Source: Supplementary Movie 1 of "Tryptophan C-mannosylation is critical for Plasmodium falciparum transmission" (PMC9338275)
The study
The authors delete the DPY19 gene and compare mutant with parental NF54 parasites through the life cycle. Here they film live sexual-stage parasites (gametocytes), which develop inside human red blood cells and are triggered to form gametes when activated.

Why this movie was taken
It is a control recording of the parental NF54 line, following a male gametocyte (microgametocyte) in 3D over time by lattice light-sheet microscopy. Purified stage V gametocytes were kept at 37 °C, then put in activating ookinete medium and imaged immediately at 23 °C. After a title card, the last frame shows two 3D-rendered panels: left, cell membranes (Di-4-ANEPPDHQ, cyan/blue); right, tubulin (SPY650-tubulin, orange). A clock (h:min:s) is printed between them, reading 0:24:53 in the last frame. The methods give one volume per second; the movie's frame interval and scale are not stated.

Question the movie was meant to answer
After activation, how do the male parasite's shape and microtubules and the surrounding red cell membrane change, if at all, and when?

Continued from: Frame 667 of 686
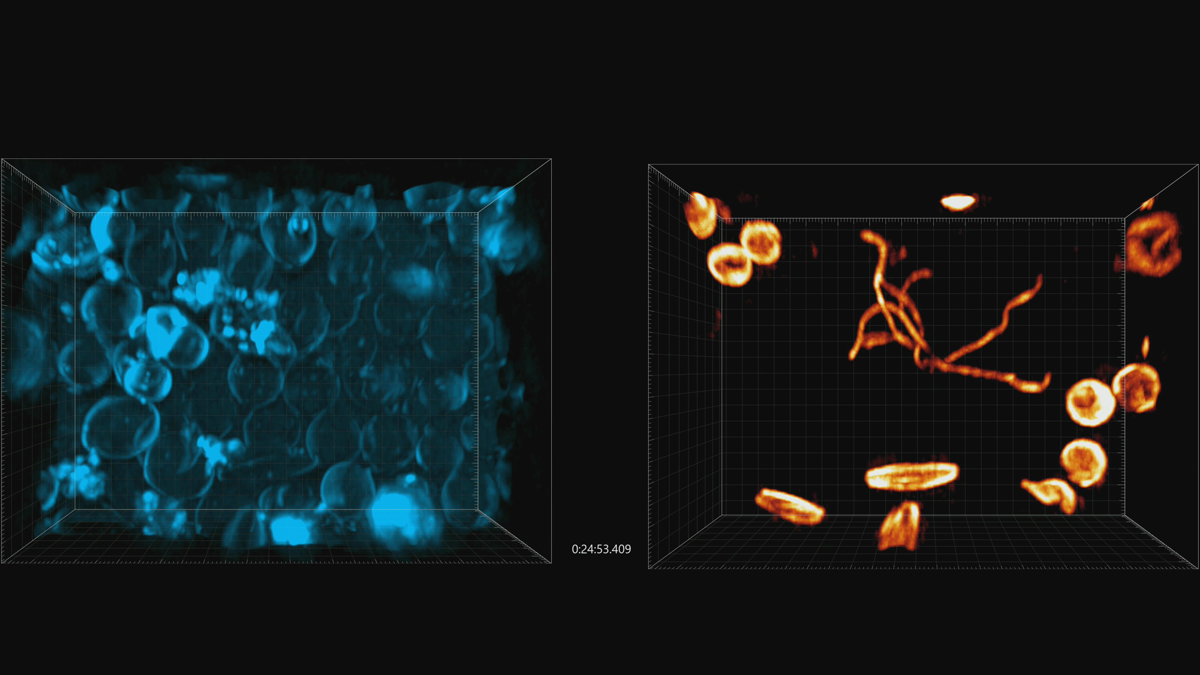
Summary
A mature male gametocyte is known to wait, arrested, inside its red cell until mosquito-like cues raise cGMP and calcium. It then rounds up, escapes its host, replicates its DNA and builds axonemes in its cytoplasm. Here the male is tapered at about 30 s and spherical by 0:48; by 1:00 it has emerged as a dim body beside a beaded membrane sphere, probably its abandoned red cell. SPY650-tubulin appears in it as one rod-like patch by 1:12, perhaps the first spindle or clustered new axonemes, then short pieces at 3:24 and hoops that meet at two poles by 6:54. The axonemes stay inside for about eight more minutes while tubulin signal slowly rises and the cell draws out along them, faster from 13:11. Flagella emerge from about 14:42 beside the membrane clump and from both poles by 15:23. At least six become visible, the longest about 16 µm, while the body thins. Axonemes probably uncoil outward, driven by dynein. Some keep changing their bends, but none is seen to detach by 24:53. Replication cannot be seen.

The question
The movie answers this partly: clearly for microtubules and parasite shape, less so for the host membrane. The male goes from tapered to rounded within about 50 s (frames 43-155), assembles axonemes fastest from about 2 to 7 min (155-227), lengthens slowly from about 8 min and becomes spindle-shaped from 13:11 (235-281), and exflagellates from about 14:42 (281-409). The replay with separated dyes confirms the order (521-667). The authors mark egress within the first minute, and two bodies appear where there was one by 1:00, but the opening itself is not resolved. The ghost's identity is inferred from its keeping its size and lacking tubulin; it remains round to the end. Loss of the male's microtubule cage is also inferred, because its starting tubulin signal was undetectable. Times exclude an unstated delay after activation, probably short because emergence near 15 min matches other work (PMC8853644), and this is one cell.

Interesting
Flagella leave from opposite poles, after axoneme bundles converge at both. Gametes may therefore form with opposite orientations, as axonemes of the rodent parasite coil around the nucleus in both directions (PMC10719364). The two-sided exit is clear; the orientation is a guess. Basal-body and DNA labels with expansion microscopy at 5-15 min would test it.

The gametes stay attached for about ten minutes, and one bends strongly while another moves mainly at its tip, bent at a bead on a red cell's edge. Gametes are known to leave basal body first (PMC8789139), so trailing ends may be held by membrane or entanglement, or dynein activity may differ. The taxane-type dye, illumination or 23 °C could also impair release; in similar imaging, phototoxicity was a constant problem and motion stopped as parasites lost viability (PMC8853644). The attachment is clear, the cause unknown; compare undyed, low-light males and film longer and faster.

Nearby gametocytes respond differently: some stay about 10 µm long throughout, while two round up within four minutes yet keep tubulin-rich rims. These may be females, as a macrogametocyte in the authors' companion movie also rounds with a tubulin rim, or slower or unactivated cells, and rounding may not need complete cage loss. I am moderately confident, since end-on views could mimic some rounding. Sex reporters, a calcium sensor and 3D shape measurements would separate these.

